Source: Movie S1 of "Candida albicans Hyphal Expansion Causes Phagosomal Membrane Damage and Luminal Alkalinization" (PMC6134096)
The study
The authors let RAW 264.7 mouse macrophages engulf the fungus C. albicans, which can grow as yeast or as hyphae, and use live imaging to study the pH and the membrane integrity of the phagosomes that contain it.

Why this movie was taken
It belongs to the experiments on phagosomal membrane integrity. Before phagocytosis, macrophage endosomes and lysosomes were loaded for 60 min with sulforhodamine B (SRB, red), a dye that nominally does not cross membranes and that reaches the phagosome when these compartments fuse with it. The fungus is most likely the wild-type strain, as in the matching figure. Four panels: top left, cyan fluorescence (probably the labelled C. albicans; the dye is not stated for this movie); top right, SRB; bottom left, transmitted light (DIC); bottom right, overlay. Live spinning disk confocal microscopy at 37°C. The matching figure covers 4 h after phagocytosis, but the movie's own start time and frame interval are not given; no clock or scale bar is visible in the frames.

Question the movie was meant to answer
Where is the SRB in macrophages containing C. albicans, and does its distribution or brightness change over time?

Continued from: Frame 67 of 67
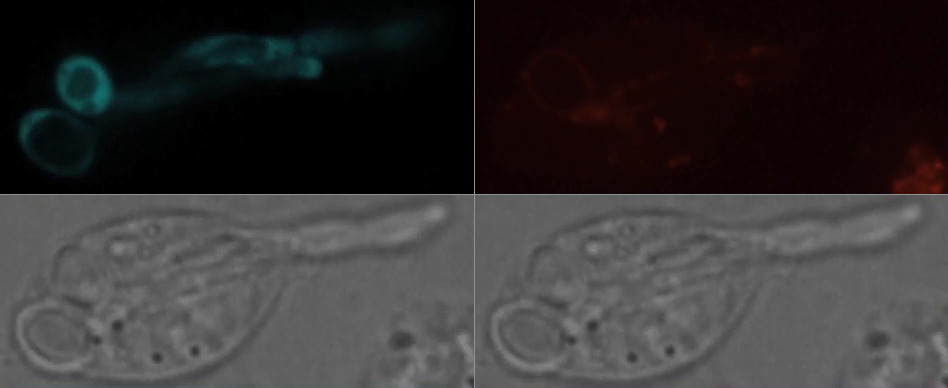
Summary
A RAW 264.7 macrophage holds two *C. albicans* cells in separate phagosomes, both already filled with SRB by fusion with endosomes and lysosomes. Each fungal cell has probably formed a hypha; the smaller cell and its hypha share one tight, continuous lumen, and the larger cell's filament runs into the macrophage's long process. Timing is known only by frame number.

Through frame 11 both phagosomes keep their SRB, and most apparent changes come from refocusing. Between frames 11 and 12 the larger cell's phagosome abruptly loses its dye, most simply by membrane rupture, and never visibly refills; a weak SRB glow along the process vanishes with it. The smaller cell's phagosome starts dimming clearly at about frame 22, has lost about half its SRB by frame 29, some 85% by frame 38 and about 95% by frame 56, then levels off. Slow leakage is likely, because the neighbouring macrophage's SRB stays nearly level meanwhile. SRB bodies persist near the hypha, though dimmer, so many endosomes or lysosomes still hold dye. Neither hypha clearly lengthens, and the macrophage keeps its outline without visible lysis.

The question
SRB lies mainly in the thin space between fungal wall and phagosomal membrane, outlining both round cells and the hypha (frames 1, 8), and in separate endosomes or lysosomes. Both its distribution and brightness change: one phagosome loses dye abruptly (frames 11–12; absence clear at 15 and 20), the other gradually (about frames 22–56).

The movie answers clearly that SRB is lost, but only partly why. The abrupt loss strongly supports rupture, because the adjacent phagosome stayed bright. The gradual loss is less certain: bleaching is unlikely, since the neighbouring macrophage held steady until a focal shift near frames 56–57, but dilution remains possible. Cytosolic SRB did not rise after either loss, so the route of the escaped dye was not seen. This is one infected macrophage, without a time scale.

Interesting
1. SRB bodies stay beside the emptied or leaking phagosomes without visibly refilling them (frames 15–67). A tracked body also lost over half its signal by frame 38, then held steady. Fusion may have stopped, delivered dye may escape at once, or lysosomes may exchange dye with the leaking phagosome. The persistence is fairly certain, the cause is not. Test with a large, leak-resistant dextran in lysosomes alongside SRB, and fusion or repair markers such as LAMP1 and galectin-3.

2. The fungus reorganizes while the second phagosome leaks: two vacuoles in the second filament give way to one (frames 29–34), and label thickens around a smaller central gap in the smaller mother cell (about frames 30–56). Growth looks stalled; in other work many hyphal tips inside macrophages stopped elongating and their compartments swelled with large vacuoles (PMC11482207). The changes are fairly certain, a link to membrane damage is a guess. Test with a vacuole marker, timed growth measurements and an *ece1* mutant.

3. The weak SRB glow in the process disappears with the abrupt loss, so the ruptured compartment probably reached far along the second filament. A small bulge with a dark body appears at the base of the process at the same frame and persists, perhaps marking a membrane response. The timing is clear, the cause and the site of rupture are not. Test with a plasma membrane marker, an outside-only fungal stain and z-stacks.

